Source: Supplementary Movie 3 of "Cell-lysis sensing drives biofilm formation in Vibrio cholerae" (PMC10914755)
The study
The authors grow the bacterium Vibrio cholerae with lytic phages or with lysate of broken cells, and use microscopy and reporters to ask whether and how threats alter its switching between free-swimming and biofilm life. One candidate pathway involves the polyamine norspermidine and its inner-membrane receptor MbaA.

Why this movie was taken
It compares strains altered in that pathway during phage challenge. Five brightfield panels, left to right: wild type control (WT Ctrl, presumably without phage); then, all with phage S5, wild type; ΔnspC (cannot make norspermidine); mbaA* (MbaA with a mutated active site, unresponsive to norspermidine); ΔvpsL (lacks an enzyme needed to make the biofilm matrix polysaccharide). Cultures were grown without shaking in 96-well plates at 25 °C, with phage added at about one per million cells. There is no fluorescent marker; multicellular structures block more light than free-swimming cells. The printed clock runs from 0 to 20 h; images were probably taken every 30 min. Scale bar 100 µm.

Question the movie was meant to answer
How does the appearance of each culture change over time, and does it differ between strains and with phage?

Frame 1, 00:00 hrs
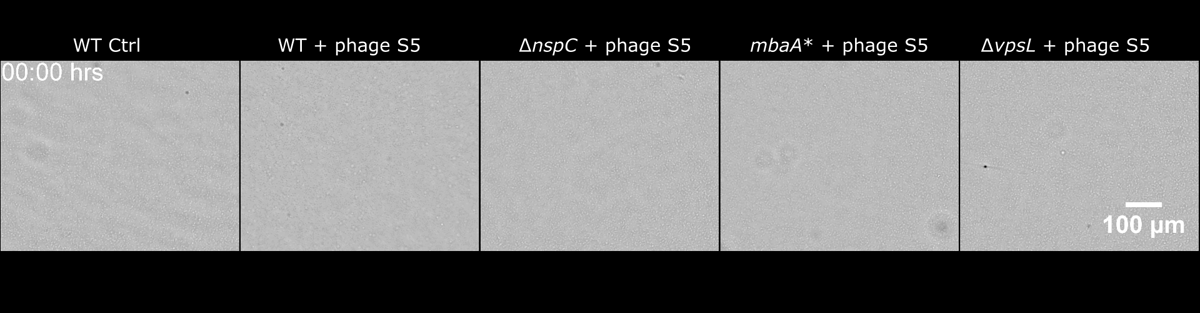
Vibrio cholerae here faces a choice between swimming alone and building a multicellular community held together by a secreted polysaccharide, VPS. From other work, the second messenger cyclic-di-GMP sets that choice: high levels turn on matrix genes and suppress swimming. MbaA, in the inner membrane, can make or break down this messenger. When the periplasmic protein NspS carries norspermidine to it, MbaA shifts toward synthesis. Because cells keep polyamines largely inside, norspermidine released by bursting neighbours could serve as a danger signal, and the strains test this idea. ΔnspC cells cannot make norspermidine, mbaA* cells cannot respond to it, and ΔvpsL cells cannot build the VPS matrix whatever they sense.

At time zero all five cultures look alike and appear to be sparse, unaggregated populations. Each field is nearly uniform, and the close-up of mbaA* shows only fine grain with no dense, light-blocking clusters; the few faint rings and specks are probably out-of-focus debris. Individual bacteria, a couple of micrometres long, cannot be reliably picked out at this scale, so swimming cannot be judged. With about one phage per million cells, almost every bacterium should still be uninfected, so phage must multiply through rounds of infection and lysis before most of the population is threatened.

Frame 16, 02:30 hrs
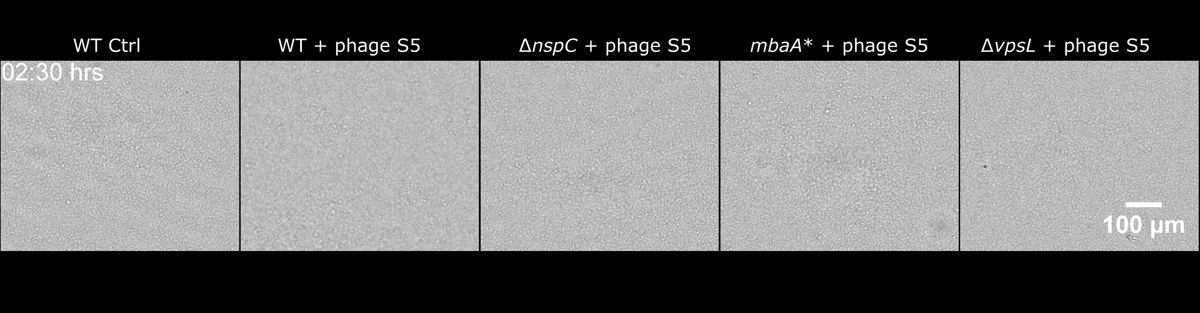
All five populations are probably growing, and none has yet committed visibly to a multicellular form. The fine grain strengthens gradually in every culture, is barely changed at half an hour and is clear by one to two hours, as expected when more cells scatter light; focus drift could add to it. In the wild type control, this texture stays evenly spread, with no compact, light-blocking clusters.

The phage-treated cultures show the same trend, so there is no sign yet of mass lysis. Starting from about one phage per million cells, the first rounds of infection may already be under way, but too few cells would have burst to thin the population or release much norspermidine. ΔnspC and mbaA* have faint darker patches by now, but these are diffuse and too weak to call aggregates. ΔvpsL, which cannot make the matrix, looks much like the others, so the visible change so far needs no VPS.

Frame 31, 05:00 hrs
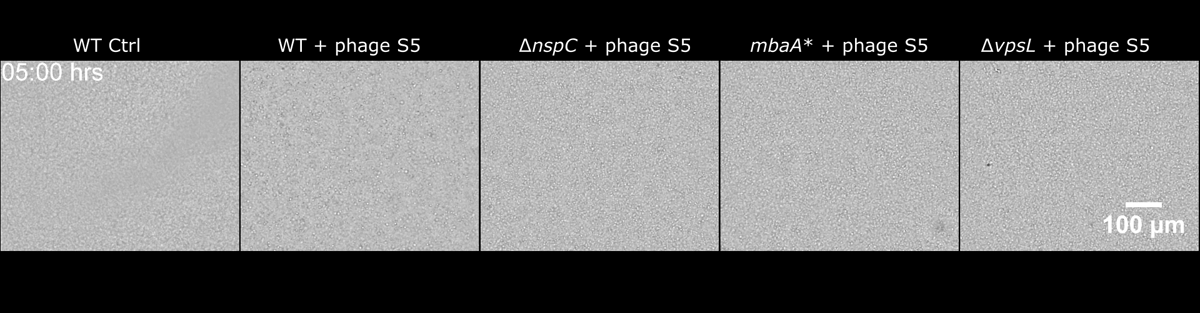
The phage-treated populations probably crash now. Their grain, which tracks cells near the floor, peaks and then drops abruptly: in wild type it falls by almost half between 3:00 and 3:30, and in ΔnspC, mbaA* and ΔvpsL by about a quarter by 4:00. As it drops, the fixed optical marks of these wells, earlier veiled by growing cells, partly reappear, most weakly in ΔvpsL. They do not return in the unchallenged culture, so thinning by lysis fits better than refocusing, although single cells are unresolved. The timing also fits the study's live-dead movie of phage challenge, where killing starts at about 3 h and most cells are dead by 4 h. A wave of lysis would release norspermidine wherever cells can make it.

In wild type alone, small light-blocking specks appear at 4:30 and are clearer at 5:00. They could be small cell clusters or remains of lysed cells.

The unchallenged wild type builds no clusters. A smooth zone appears there by 4:00 and takes a different place and shape in each later frame, so it is not an attached biofilm. It is probably a dense stream of cells or fluid, though uneven focus could contribute. The faint patches in ΔnspC and mbaA* did not persist.

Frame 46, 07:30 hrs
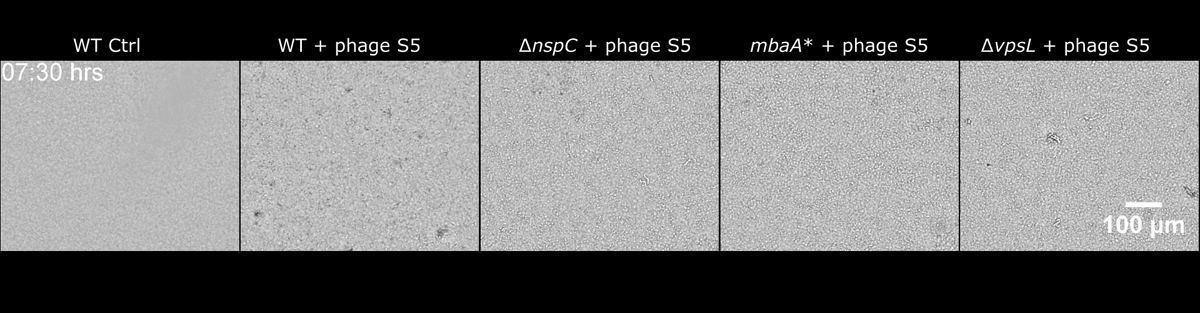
The phage-challenged wild type is now building multicellular clusters. Fixed, light-blocking clusters first appear at 6:00-6:30, and two near the lower edge of the field grow in place to roughly 20 µm by 7:30. The specks scattered at 5:00 do not lie where colonies later form, so most were probably not their founders; the sites are set from about 6:00. Staying put suggests attachment. Growth could come from division of surviving cells, recruitment of swimmers, or both. Probably, norspermidine from the earlier lysis is acting through MbaA to raise cyclic-di-GMP and matrix production, though the signal itself is not visible.

Grain thickens again in all phage-treated cultures, probably as survivors regrow. ΔnspC and mbaA* show only a few small dark spots by 7:00-7:30, so clustering appears weakened or delayed. ΔvpsL carries sparse, irregular pieces about 10-15 µm across at 5:30, and one loose clump of about 25-30 µm at 7:30. They shift between frames, so they are not anchored, and show that clumps alone do not prove VPS-dependent biofilm.

Unchallenged wild type stays cluster-free while its grain fades, probably from rising density, though focus may contribute. Its smooth zone now stays mostly on one side, weakening the stream reading.

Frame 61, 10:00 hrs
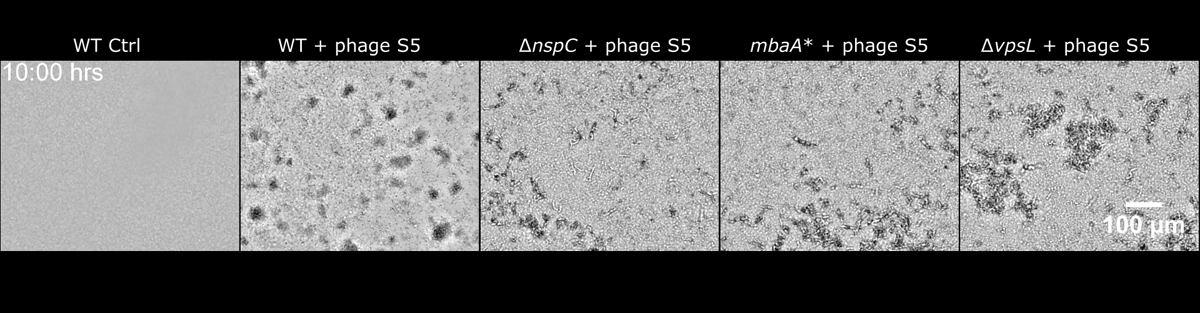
The cultures now aggregate in two distinct ways. Phage-challenged wild type builds dozens of compact colonies, mostly 20-40 µm wide, that darken in place, as attached biofilms growing in a VPS matrix would. From about 9:00 nearly the whole pattern holds still between frames.

ΔvpsL instead forms loose, granular flocs that shift as they grow. One goes from about 40 µm at 8:00 to about 150 µm across by 9:30-10:00. This is fast for division alone, so it probably also captures cells, merges with other clumps or flattens. Aggregation itself therefore does not need VPS. In other work, V. cholerae at high density aggregates in liquid without VpsL, under quorum-sensing control (PMC6351105), a possible route here.

Slender, bent threads tens of micrometres long appear in ΔnspC from 8:00, and many more by 9:30. They are probably chains or filamentous cells among the survivors, and some later lie in ragged clumps. mbaA* clumps from 9:00 and ΔnspC mainly after it, both resembling ΔvpsL rather than delayed wild type. This supports norspermidine signalling as a requirement for compact colonies. Unchallenged wild type stays cluster-free; the mutants lack matching phage-free controls here.

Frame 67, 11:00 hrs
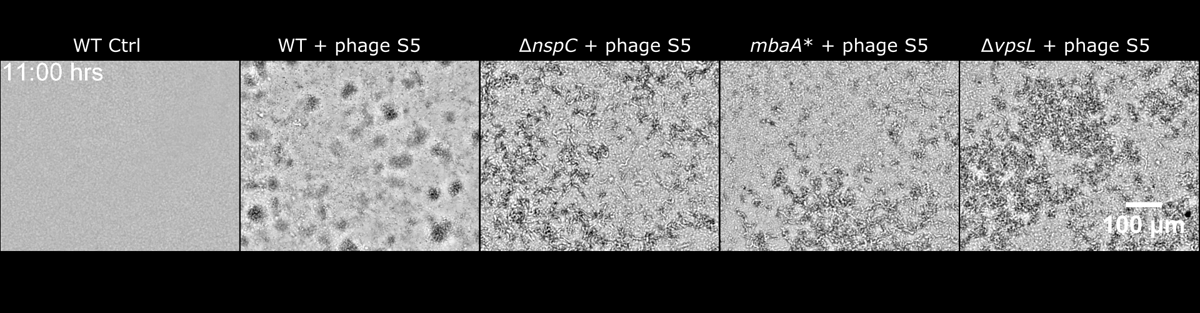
Loose aggregation is now accelerating in the matrix-deficient mutant and in ΔnspC, while the wild type's compact colonies make their last clear gain. In ΔvpsL, neighbouring flocs spread toward each other, bridge by 10:30 and by 11:00 form a granular mass at least 300 µm across. This supports merging and capture of cells. The mass becomes more open as it widens, so flocs may also be loosening or settling flat onto the well floor.

ΔnspC clumps go from scattered strings to a network over much of the field, and their dark cover triples within an hour. Division alone would need a doubling about every 35-40 min, so settling or capture of cells probably helps. mbaA* cover hardly changes and stays concentrated on one side, perhaps by chance. All three clump patterns rearrange between frames, so none is anchored like the wild-type colonies.

Phage-challenged wild-type colonies hold their positions and widen by about 5 µm while becoming paler at their centres, most of it by 10:30; growth outward or a focus change could do this. The grain between them fades slightly, which cannot distinguish recruitment or lysis of free cells from defocus. Unchallenged wild type remains cluster-free.

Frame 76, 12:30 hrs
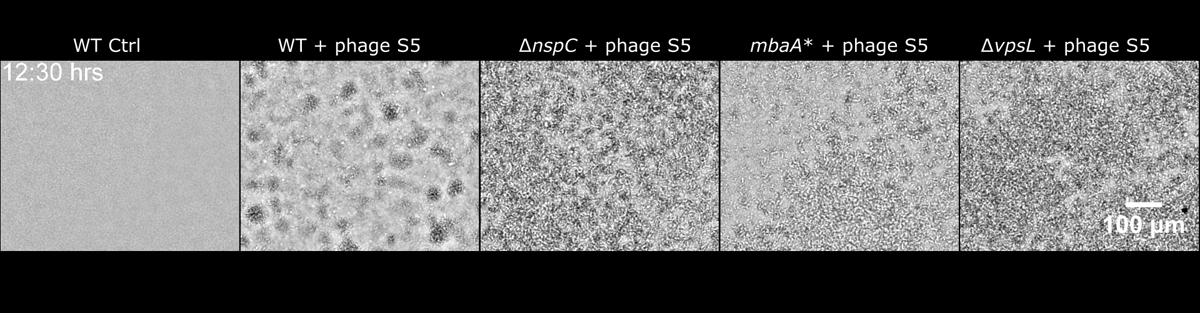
The mutant cultures are turning from separate flocs into a nearly continuous, loose bacterial population, without building compact colonies. In ΔnspC, the gaps between clumps fill mostly by 12:00, and the clumps lose their outlines as they join; the separate threads can then no longer be traced. ΔvpsL closes most of its open spaces by 12:30, while mbaA* spreads outward from its dense side more slowly. Contrast falls within some of these masses as coverage rises, so flocs are probably spreading or settling as well as gaining cells. Growth of phage-resistant survivors could contribute. In another V. cholerae phage, resistance came from loss of O-antigen on the cell surface and made cells clump and settle (PMC8706939), so a similar change might explain the stickiness here, although the receptor of S5 is not shown.

Phage-challenged wild type keeps its separate colonies in place with little growth, consistent with VPS anchoring. Its surroundings do not fill in, so the same loose overgrowth is absent there. Unchallenged wild type remains cluster-free.

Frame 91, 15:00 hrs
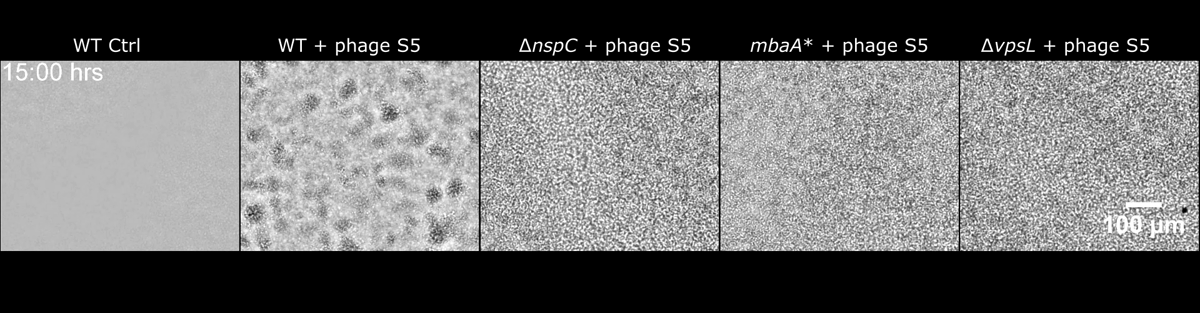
The signalling and matrix mutants finish merging into an even, grainy population, in which separate flocs can no longer be traced. ΔnspC closes most of its remaining gaps by 13:30 and ΔvpsL by about 14:00, while mbaA* fills its sparse side gradually and keeps a fainter edge even at 15:00. This slow filling could come from division alone, though settling and floc dispersal could contribute. In all three, a small part of the fine grain starts to keep its place from one frame to the next, where at 12:00 almost none did. Some cells are therefore probably lodged on the floor or packed tightly, while most still move. Expanding phage-resistant survivors remain a plausible source, but resistance is not visible. ΔnspC turns abruptly paler and coarser between 14:30 and 15:00, which could reflect a thickening population or focus.

Phage-challenged wild type has reached a stable state: the same colonies keep their positions and sizes, and the spaces between them stay open. Anchored, matrix-bound cells would behave this way, but stability alone cannot show protection from phage or that the cells are alive. Unchallenged wild type grows still smoother without clusters, consistent with a dense free-swimming population.

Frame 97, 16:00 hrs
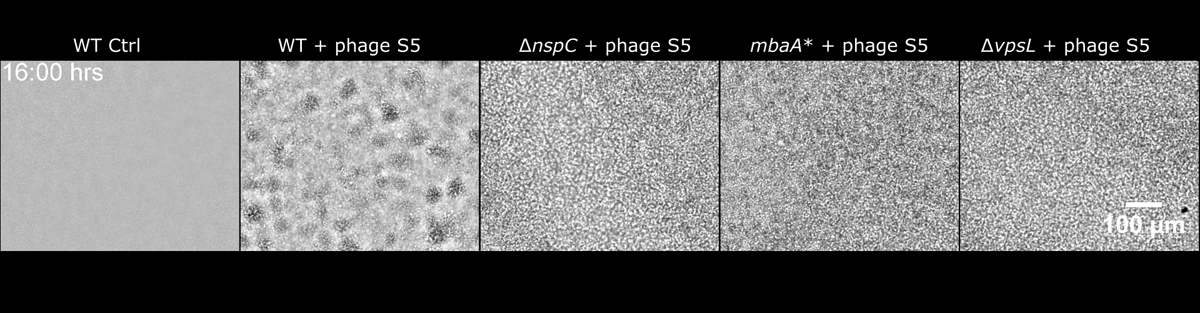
The three phage-treated mutants now diverge in timing. The mbaA* culture is still filling in: its dark cover rises from about a fifth to nearly two thirds of the field by 16:00, and its sparser side gains the coarse grain of the denser side, leaving a faint gradient. A gradual advance like this fits division plus drift or swimming of cells into the gap, probably by phage-resistant survivors. ΔnspC and ΔvpsL, which filled first, are instead becoming paler, with dark cover falling in both. This could mean that cells are spreading up into the liquid, or that the packed population near the floor is loosening, though focus could contribute.

Most of the fine grain in the mutants rearranges within half an hour and nearly all of it within three hours, so most cells are loosely held or moving and few stay fixed, although single cells are not resolved. No mutant holds compact colonies.

Phage-challenged wild-type colonies keep their places and sizes, and the texture inside them is largely the same from frame to frame, as expected of matrix-anchored cells. The spaces between them have changed little. Unchallenged wild type remains smooth and cluster-free.

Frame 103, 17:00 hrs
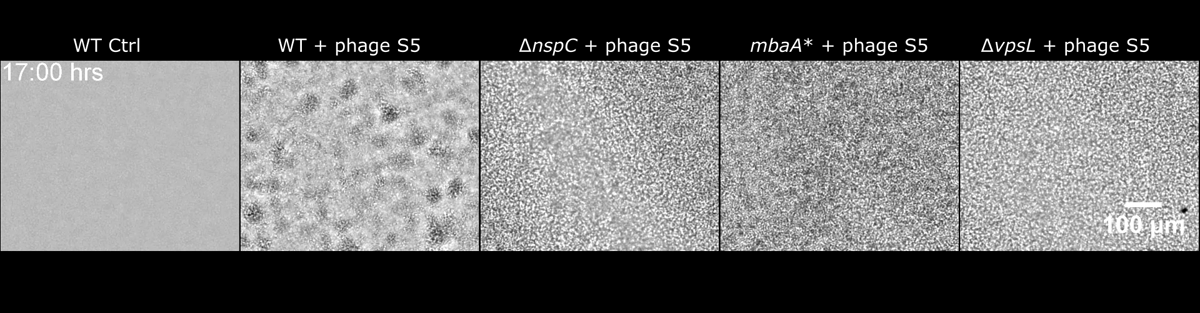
The ΔnspC and ΔvpsL cultures may be starting to resemble the unchallenged wild type: a dense population without clusters. In ΔnspC, a paler streak present by 16:00 becomes a smoother zone with fainter grain by 16:30 and is clearer at 17:00. ΔvpsL pales over most of its field between 16:00 and 16:30, losing nearly all its dark cover, and then begins to smooth. The unchallenged wild type developed a similar smooth zone from about 4:00 before its whole field lost its grain. If the cause is the same, these mutants are probably regrowing as free cells, perhaps phage-resistant survivors, about 12 hours late. Fresh lysis could also weaken the grain, as could uneven focus, and neither can be excluded yet.

mbaA* moves the other way: it keeps darkening and becomes evenly grainy, with no smoothing, in keeping with its slower filling.

Phage-challenged wild-type colonies keep their places and sizes, with slightly softer outlines but no visible dispersal, so the compact state persists while the mutant cultures keep changing. Unchallenged wild type is unchanged.

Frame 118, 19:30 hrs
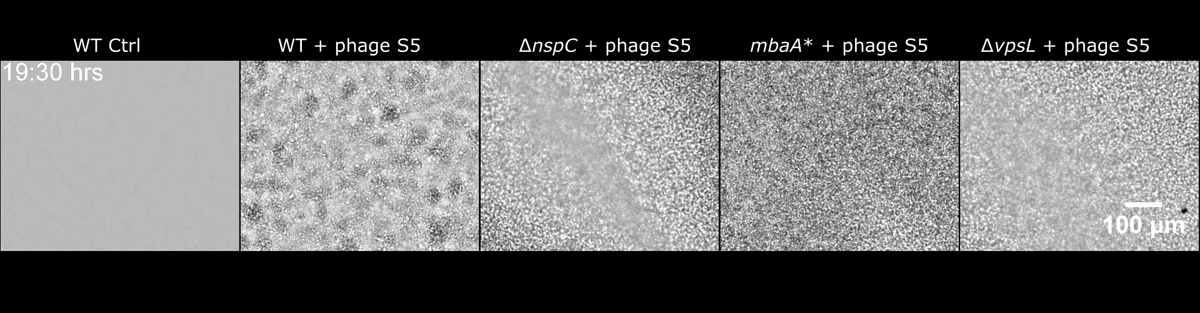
The ΔnspC and ΔvpsL cultures keep moving toward the smooth, cluster-free state of the unchallenged wild type, which strengthens the idea that they are regrowing as dense populations of loosely held or free cells. In ΔnspC, the smooth zone sharpens into an oblique band by 18:00 to 18:30 and then broadens slowly. ΔvpsL smooths more diffusely on one side. This steady change over two hours argues against momentary focus flicker, and no clearing or new debris points to mass lysis, though uneven optics across the well could shape the zones. Phage-resistant survivors remain the likely source. mbaA* darkens until about 18:00 and then stays evenly grainy, perhaps because it filled in later.

Phage-challenged wild-type colonies still hold their positions, but stand out less, and a fine grain builds up in the spaces between them, by about a quarter since 17:00. Nearly half of this grain pattern keeps its place over half an hour, far more than in the mutants, so at least part of it is probably cells attached to the floor rather than swimmers. They may be regrowing or leaving the colonies, though focus could contribute. No colony visibly disperses, so lasting compact colonies are confined to the strain that makes and senses norspermidine and makes VPS. Unchallenged wild type is unchanged.

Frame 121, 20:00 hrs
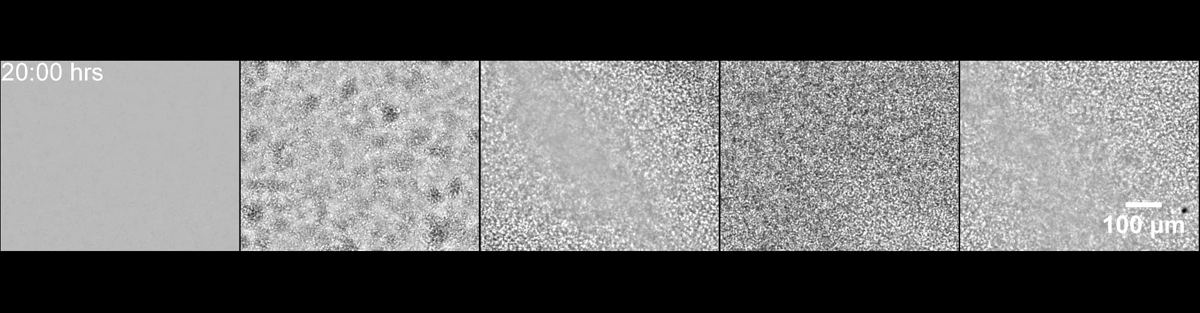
The system ends in two different states, and this last half hour brings only small continuations of earlier trends. In ΔnspC, the smooth zone widens a little and its edges blur, and ΔvpsL softens slightly further, as expected if free or loosely held cells keep getting denser. The grain of ΔnspC rearranges almost completely between the two frames, so few of its cells can be locked in a matrix, though single cells are unresolved. mbaA* stays evenly grainy.

Phage-challenged wild-type colonies keep their places to the end, as VPS-anchored cells would, though they are slightly paler again, while unchallenged wild type never clusters. Together these outcomes support a danger response in which norspermidine, probably released by lysed neighbours, acts through MbaA to drive matrix-dependent colonies. Without that pathway or VPS, cells clump later or only loosely, then lose those clumps. One caution is that in other work ΔnspC fails to form biofilms even without phage (PMC8079147), so its failure here cannot by itself point to norspermidine from lysed cells. Lysis is only inferred from the early loss of grain. Cyclic-di-GMP, phage resistance and survival inside the colonies were never visible, so this movie cannot show that the biofilm protects.

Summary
*Vibrio cholerae* can swim alone or build communities held together by the polysaccharide VPS. From other work, norspermidine acting through MbaA raises cyclic-di-GMP and turns on matrix genes (PMC8967002). All five cultures began as similar, sparse populations and became grainier by 2:30, probably through growth. The phage-treated cultures then lost grain abruptly at 3:30-4:00, probably because most cells lysed; the study's live-dead movie shows killing at this time. Phage-challenged wild type set down fixed clusters from 6:00-6:30, had dozens of compact colonies by 10:00, and changed little in colony position or size after 11:00. Probably, norspermidine from lysed cells triggered this response. ΔvpsL carried loose pieces from 5:30, threads appeared in ΔnspC from 8:00, and mbaA* and ΔnspC clumped from about 9:00. These flocs never held still, and they merged by 12:30-16:00 into grainy populations. ΔnspC and ΔvpsL then paled and partly smoothed by 20:00, probably as survivors regrew, while mbaA* stayed dense and grainy. Unchallenged wild type never clustered and became smooth, as a dense free-swimming population would. Late in the movie, fine grain also builds up between the wild-type colonies.

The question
The movie answers the question clearly for appearance and partly for mechanism. With phage, wild type changes from an even population to separate, stationary colonies, visible at 7:30 and unmistakable at 12:30 and 16:00; without phage it never does. ΔnspC, mbaA* and ΔvpsL instead pass through loose, shifting aggregation (9:00-12:30) to a grainy population (16:00), and none builds lasting compact colonies. This supports a requirement for norspermidine synthesis, MbaA sensing and VPS. However, each condition is one field and the mutants lack phage-free controls; ΔnspC fails to form biofilms even without phage (PMC8079147). Untreated wild type does form small, temporary colonies in the study's two lysate movies, so the bare control here depends on its conditions. Norspermidine and cyclic-di-GMP are unseen, and lysis is seen only indirectly. Whether the colonies protect cells is not answered.

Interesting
First, ΔvpsL pieces are present by 5:30, hours before ΔnspC and mbaA* clump. Intact norspermidine sensing might promote VPS-independent adhesion, released DNA might glue cells, or the quorum-sensing aggregation known in strains lacking VpsL (PMC6351105) might act. Timing is moderately certain, cause uncertain. Replicate ΔvpsL *mbaA double mutants, DNase, and quorum-sensing and adhesin deletions would test this.

Second, all three mutants lose their flocs, ΔnspC shows long threads first, and ΔnspC and ΔvpsL move toward the smooth state of unchallenged wild type. Phage-resistant survivors may be taking over; resistance to another phage through O-antigen loss makes *V. cholerae* clump (PMC8706939). I am confident of the change, less so of resistance. Plating cells over time, re-challenging them with S5 and sequencing them would test it.

Third, wild-type colonies nearly stop growing by 11:00, then stand out less from about 16:00 while grain between them rises by roughly two fifths from 12:30 to 20:00. Part of this grain stays in place over half an hour, so some cells may be settling and attaching between colonies, after regrowth or after leaving them. Focus could contribute, so confidence is low to moderate. Confocal imaging with differently labelled colony and free cells, a viability stain and a matrix label would separate these possibilities.

